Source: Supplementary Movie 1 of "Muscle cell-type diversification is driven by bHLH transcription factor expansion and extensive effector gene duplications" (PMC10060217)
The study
The authors compare the muscle cell populations of this animal by gene expression, gene knockout and measurements of movement in live polyps.

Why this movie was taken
It is an example of the time-lapse films used to measure contraction speeds. Live juvenile polyps (4–8 tentacles) carry the myhc-st::mCherry transgene, which labels the retractor muscles of the mesenteries (inner folds of the gastric cavity) and of the tentacles. Single greyscale panel from an inverted microscope; bright signal is taken to be mCherry, over dim views of the whole animals. Several polyps are in or partly in view. The image area shifts on a black canvas, probably from image stabilisation. In these experiments dilute acetic acid was added to trigger tentacle (1:1000) or whole-body (1:100) contraction, and peristaltic movements were also measured; which applies here, and when any acid was added, is not stated. Frame interval not given. Scale bar 100 µm.

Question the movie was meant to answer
How do the labelled muscles, body column and tentacles change in length and shape over time, and how quickly?

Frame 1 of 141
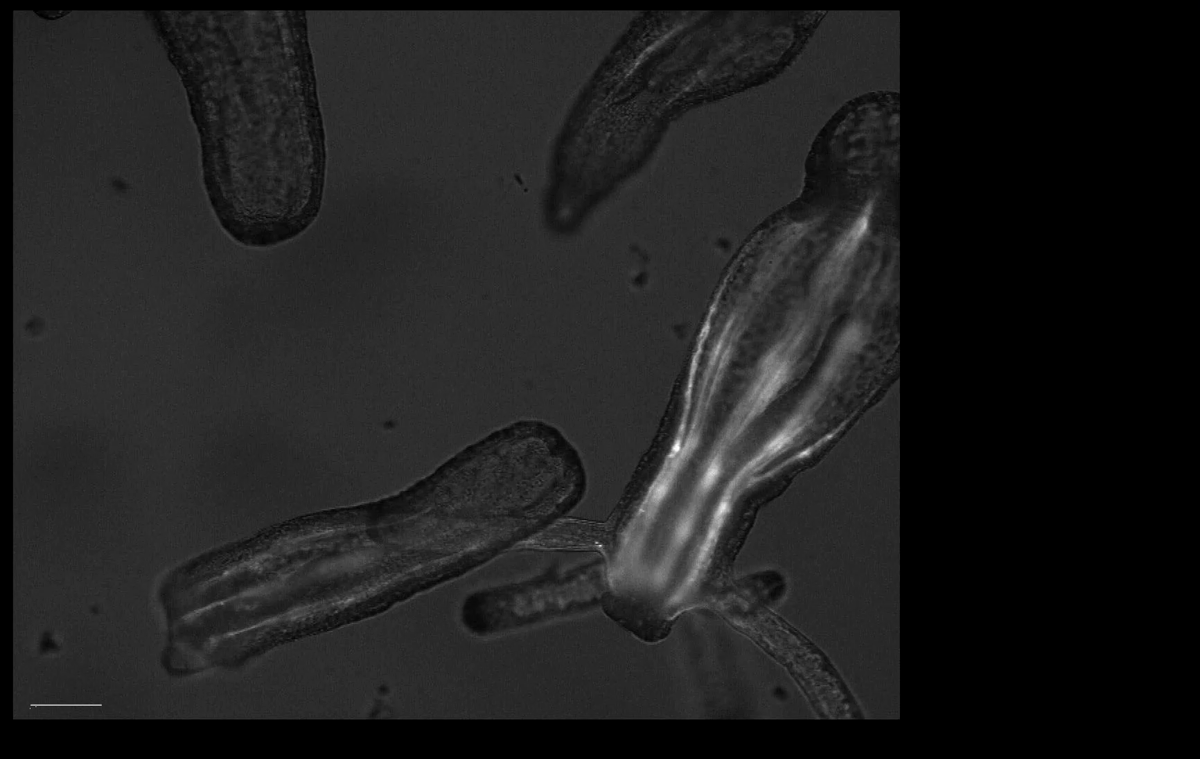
A juvenile *Nematostella* is a water-filled tube: two epithelia enclose a gastric cavity that acts as a hydrostatic skeleton. Eight mesenteries run along the column, each carrying a longitudinal retractor muscle; when these shorten together, they pull the mouth end toward the foot. Ring muscles narrow the column, displacing fluid and so lengthening or swelling other regions. From other work, the retractors of mesenteries and tentacles are the fast muscles, while the ring and parietal muscles act more slowly. The myhc-st::mCherry reporter marks only the retractors, so the slower muscles must be read from body shape.

The main polyp is extended, with its mouth end at the dark dome ringed by tentacles. Its labelled retractors run as long, nearly straight bands, close together near the mouth and splayed across the wider mid-column, so they are not strongly shortened. Two tentacles are long and thin, while others look shorter and blunter, through partial contraction or foreshortening. A waist separates the swollen column from the rounded foot end, probably ring-muscle constriction, perhaps peristalsis; one frame cannot show whether it travels. Neighbouring polyps carry weaker signal, possibly through lower expression. The test is which dimension changes first, and how fast.

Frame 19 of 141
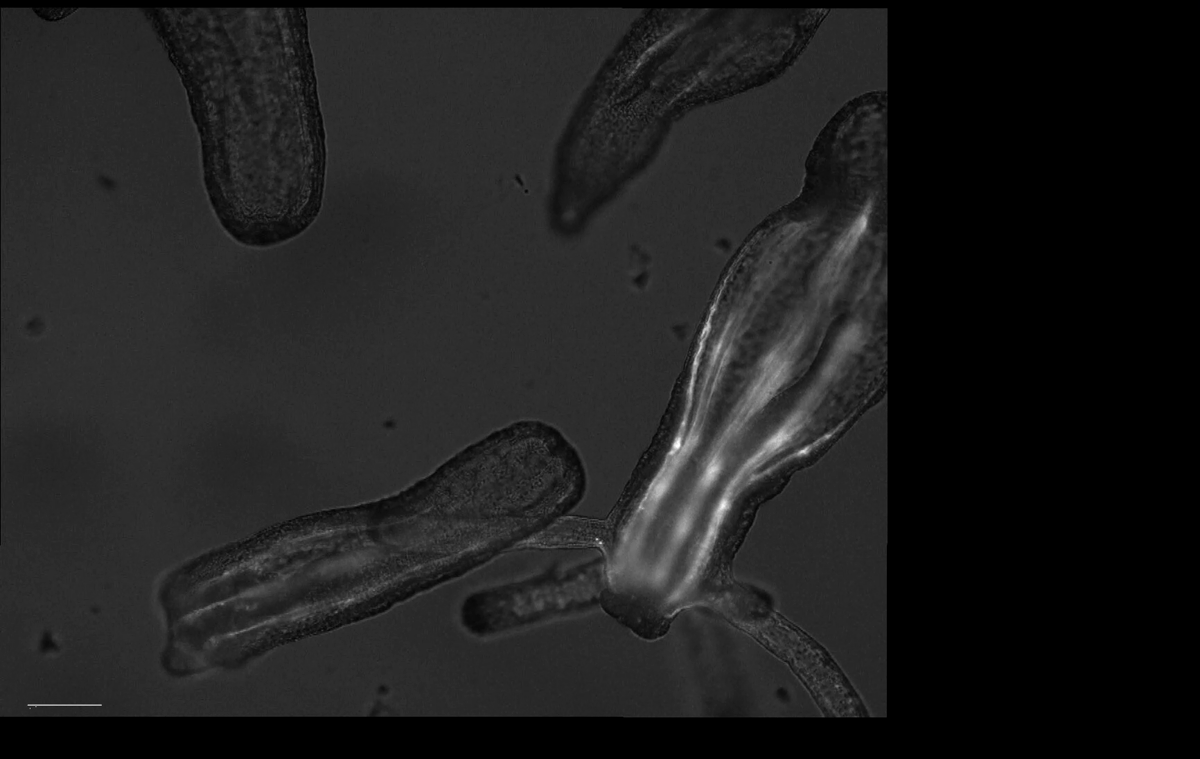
The main polyp holds its posture: column length and width, the splay of the mCherry-labelled retractors and the waist near the foot are all essentially unchanged. The retractors are therefore not shortening measurably. The waist has not travelled either, which argues against a fast peristaltic wave and fits sustained ring-muscle tone, though a wave too slow to register over these frames remains possible.

The one clear movement is local. A short tentacle beside the mouth stays still at first, then late in the interval its tip swings away from the column toward the neighbouring long tentacle and looks blunter and softer. Its longitudinal muscle probably contracted unevenly, bending it and perhaps shortening it slightly; part of the apparent shortening could be tilt out of focus. The other tentacles and the neighbouring polyps stay in place, so this looks like one tentacle acting on its own, not a coordinated withdrawal. There is no sign yet of an acid-triggered whole-body response.

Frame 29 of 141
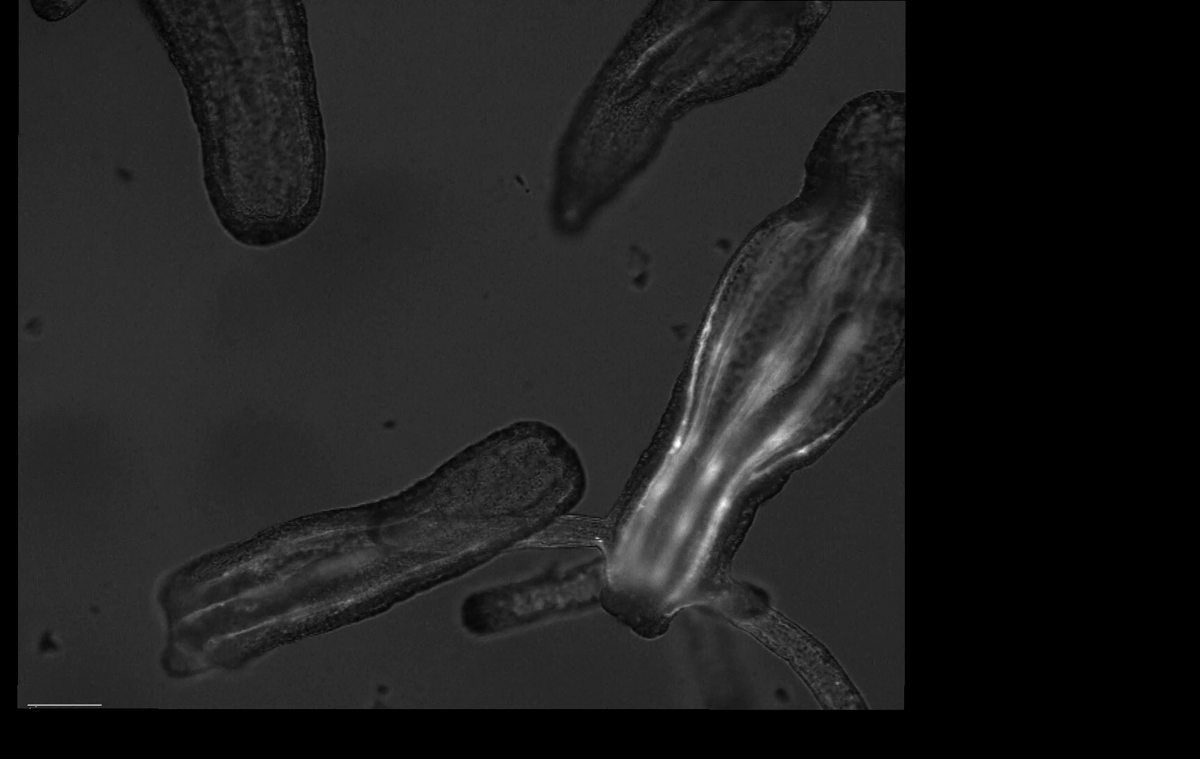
The main polyp is still holding its posture. The mCherry-labelled retractors keep the same length, spacing and splay from mouth to mid-column, so they are neither shortening nor being stretched measurably. More of the column's far flank comes into view only because the imaged field shifts, so this is not swelling. The waist near the foot keeps its place and width, which further supports steady ring-muscle tone over a travelling wave, though a very slow wave is still possible.

The short tentacle that bent earlier stays blunt and close to the long tentacle beside it. It has neither re-extended nor drawn in further, and its neighbours have not followed. Its movement therefore stayed local; the tentacle is probably holding some muscle tone or resting passively in its new position. The neighbouring polyps also keep their shape, so nothing here looks like a shared response to acid, and this stretch serves as a resting baseline for later contractions.

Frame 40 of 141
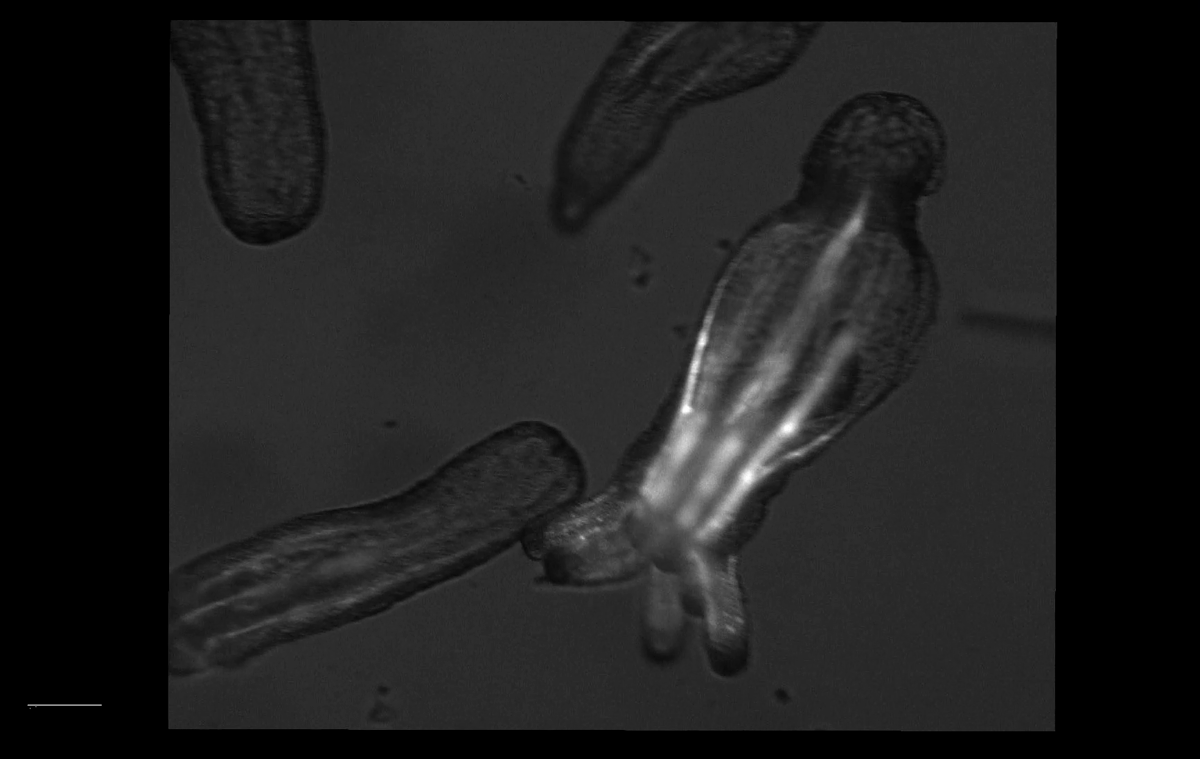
The main polyp withdraws its tentacles and shortens its column together, so the response now involves the whole oral half. By frame 31 both long tentacles are already shorter. The thin one lying across the neighbour falls from about 330 to 260 µm, and by frame 35 to about half its first length, when the visible tentacles have become short, thick stubs. Shortening with thickening fits longitudinal tentacle retractors working against nearly constant fluid volume, although tilt may exaggerate it.

The mouth end starts footward in that same first step, by roughly 30 µm, then about 50 µm more by frame 35 and some 15 µm more by frame 40. The oral ends of the mCherry-labelled retractors move with it while their aboral ends stay put, so the mesentery muscles are themselves shortening. New exposures appear only at frames 31, 35 and 40, so which muscle fired first cannot be told. The waist stays put, leaving no sign of peristalsis.

Nerves probably coordinate tentacles and column. The neighbouring columns do not contract, which argues weakly against dilute acid reaching them all. Focus and the imaged field also shift from frame 31, so disturbance during handling is possible, as is spontaneous or touch-evoked withdrawal.

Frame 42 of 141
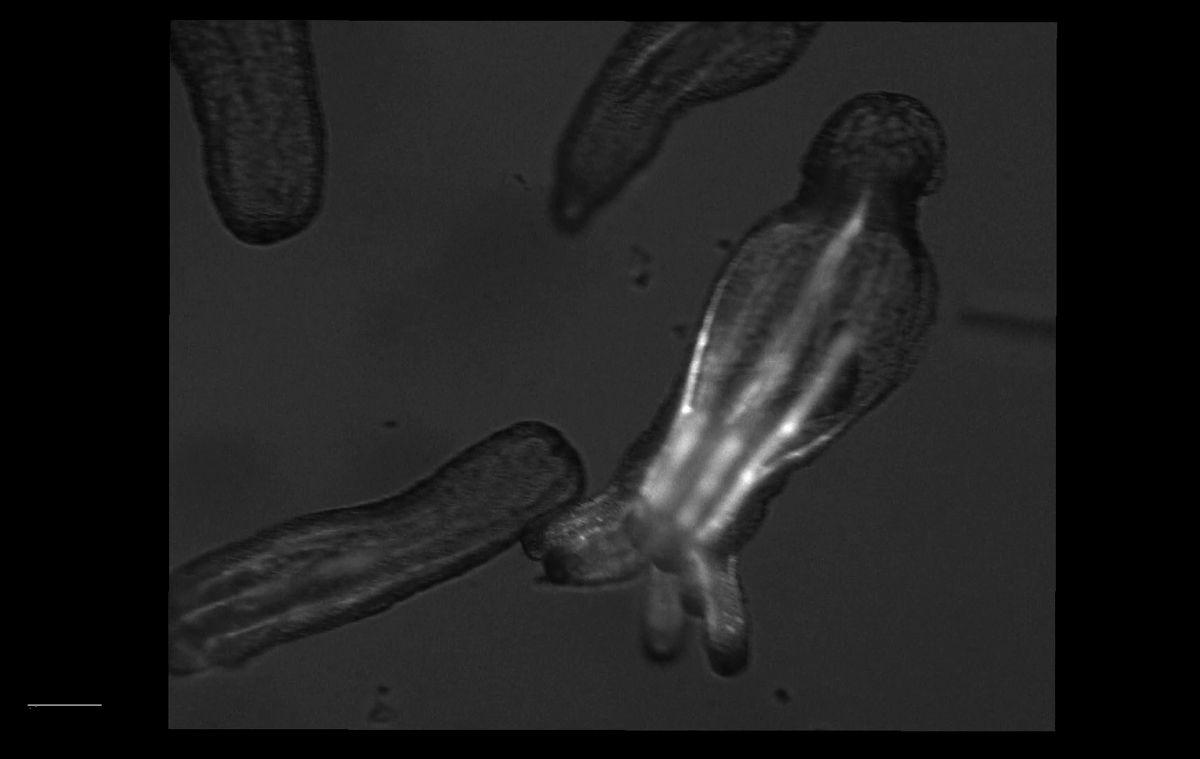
The main polyp is seen in its partly contracted state, with short, thick tentacles and the mCherry-labelled retractors drawn footward at their oral ends. Frames 40 to 42 repeat a single exposure, so the unchanged posture is not evidence that the muscles have paused or are holding tension.

The exposure does show what the withdrawal has reached so far: the waist near the foot is where it was at rest, and the neighbouring polyp beside the contracted tentacle has kept its column shape. There is therefore still no travelling ring contraction and no shared response that would point to acid.

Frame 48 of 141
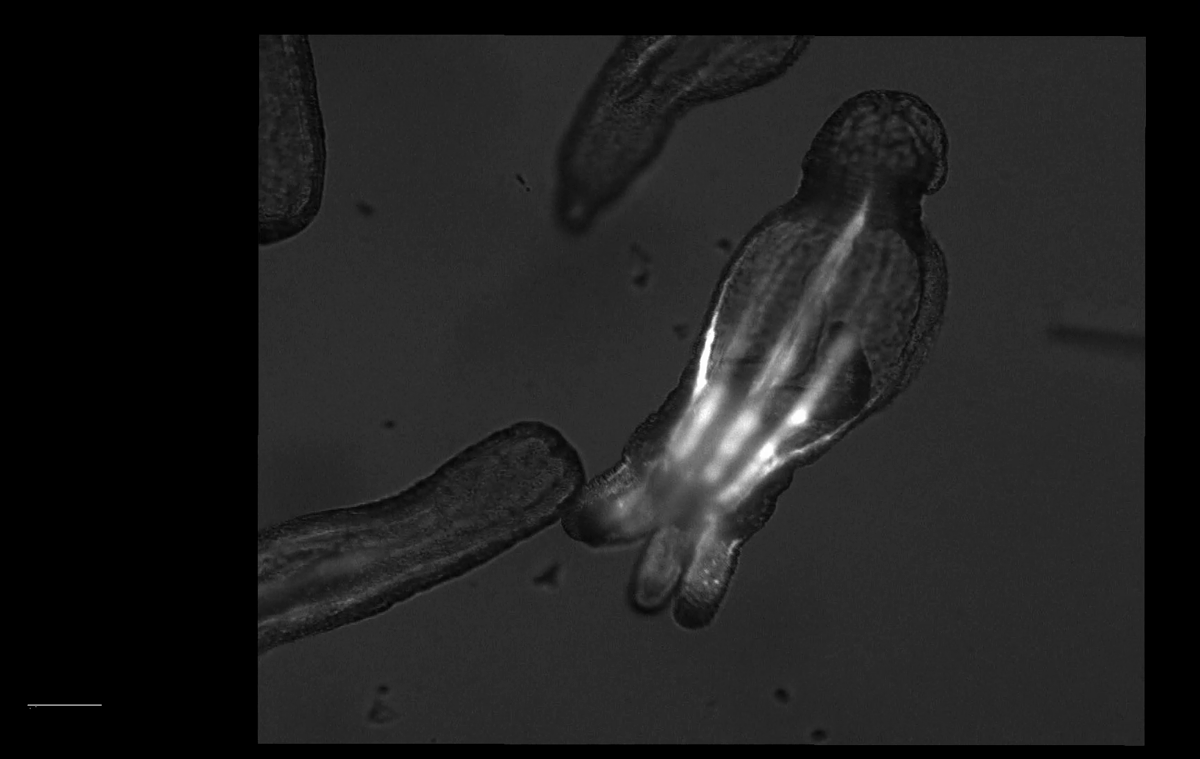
The main polyp continues its contraction, now more in the oral half of the column than in the tentacles. The oral ends of the mCherry-labelled retractors move footward by about 35 µm in the exposure that appears at frame 44 and by a further 25 µm or so at frame 48. The frames between repeat one exposure, so no pause can be read there. Bright spots along the retractors move closer together, and move farther the nearer they lie to the mouth, so the muscle itself is shortening there, not just being carried along. The sharper focus at frame 48 means the added brightness is no measure of force.

The body wall near the mouth becomes wrinkled, probably because the epithelium buckles as the retractors beneath it shorten. Mid-column width changes by only a few percent, so there is little room there for displaced fluid; some may be leaving through the mouth. The waist stays put. The closest neighbour's column does not move, although its mouth end leaves view, so neither peristalsis nor a shared acid response is evident.

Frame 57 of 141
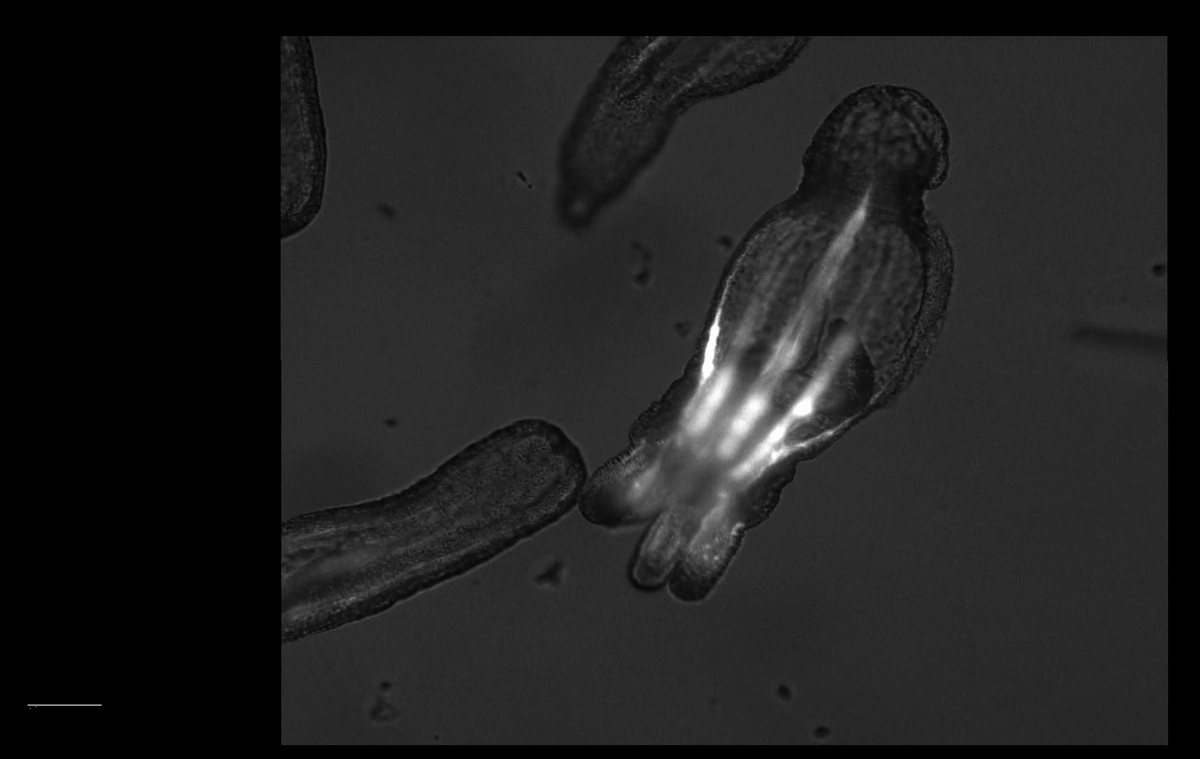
The main polyp keeps contracting without re-extending, again most strongly at the mouth end. The oral ends of the mCherry-labelled retractors move footward by about 23 µm in the exposure at frame 52 and about 14 µm at frame 57, smaller increments than before. Mid-column parts of the muscles shift only slightly, so shortening is still concentrated orally. The two tentacles side by side become stubbier and press together, suggesting that their own retractors also shorten, although tilt could add to this.

The body wall around the mouth folds into deeper scallops, supporting buckling over a shortening core. The mid-column hardly widens, so displaced fluid is not obviously collecting there. The diminishing increments fit one continuing contraction that is starting to slow; the apparent halts between them are repeated exposures, and give no evidence of separate nerve-driven bouts. The waist stays in place and the neighbouring polyps do not contract clearly, so this still looks like one animal's graded withdrawal, with no peristalsis visible.

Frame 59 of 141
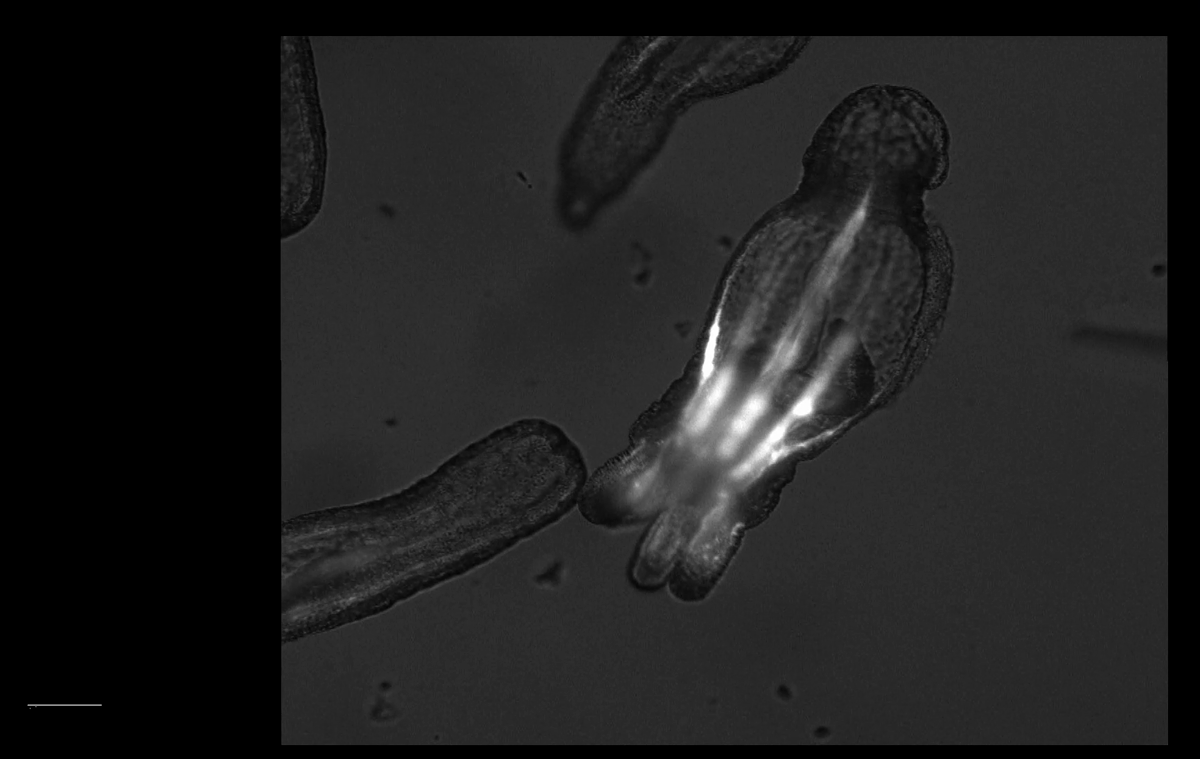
The main polyp is seen with its oral retractors shortened, its tentacles stubby and the body wall folded into scallops around the mouth. Frames 57 to 59 repeat a single exposure, so whether the muscles are pausing, holding tension or still pulling cannot be judged here.

One contracted tentacle lies against the rounded, tentacle-free end of the neighbouring polyp, probably its foot. Touch remains a possible trigger for the withdrawal, but this exposure cannot show whether the contact has any continuing effect. The waist is still in place, so there is no evidence of peristalsis.

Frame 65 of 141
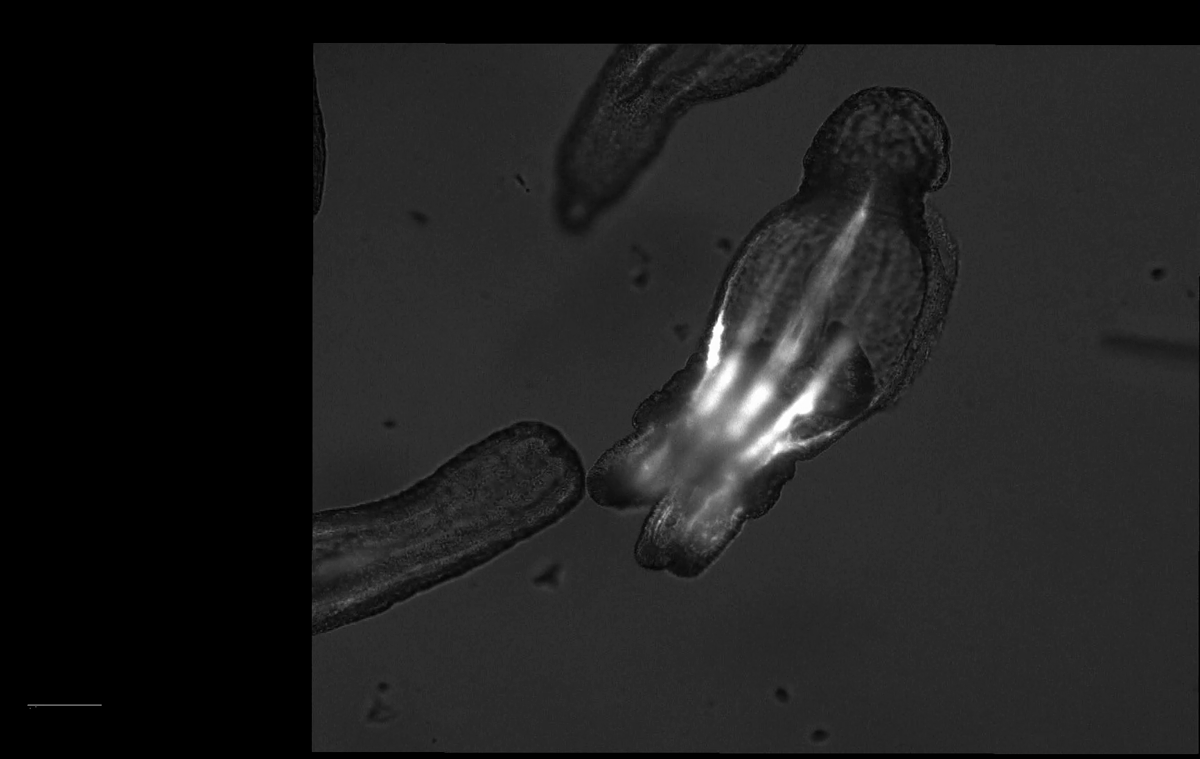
The main polyp's retractors shorten further, again most at the mouth end. The tentacle tips are drawn roughly 30 µm toward the foot, about half in the exposure at frame 61 and half at frame 65. The oral ends of the bright mCherry-labelled muscles shift somewhat less, about 25 µm, and the foot and the aboral ends of these muscles hardly move. Shortening of the oral muscle, plus some further tentacle withdrawal, would explain that gradient. No re-extension appears from one exposure to the next, so the contraction looks continuous at this sampling.

The paired tentacles become stubbier and overlap into one mass, while the scalloped body wall thickens around the mouth. The mid-column keeps almost the same width, giving no clear sign of fluid pushed there. The tentacle beside the neighbour draws back until contact is barely kept or lost. The contraction thus continues as touch weakens, so sustained contact is probably not what drives it. The neighbour's shape and the main polyp's waist stay steady, again without clear peristalsis or a shared acid response.

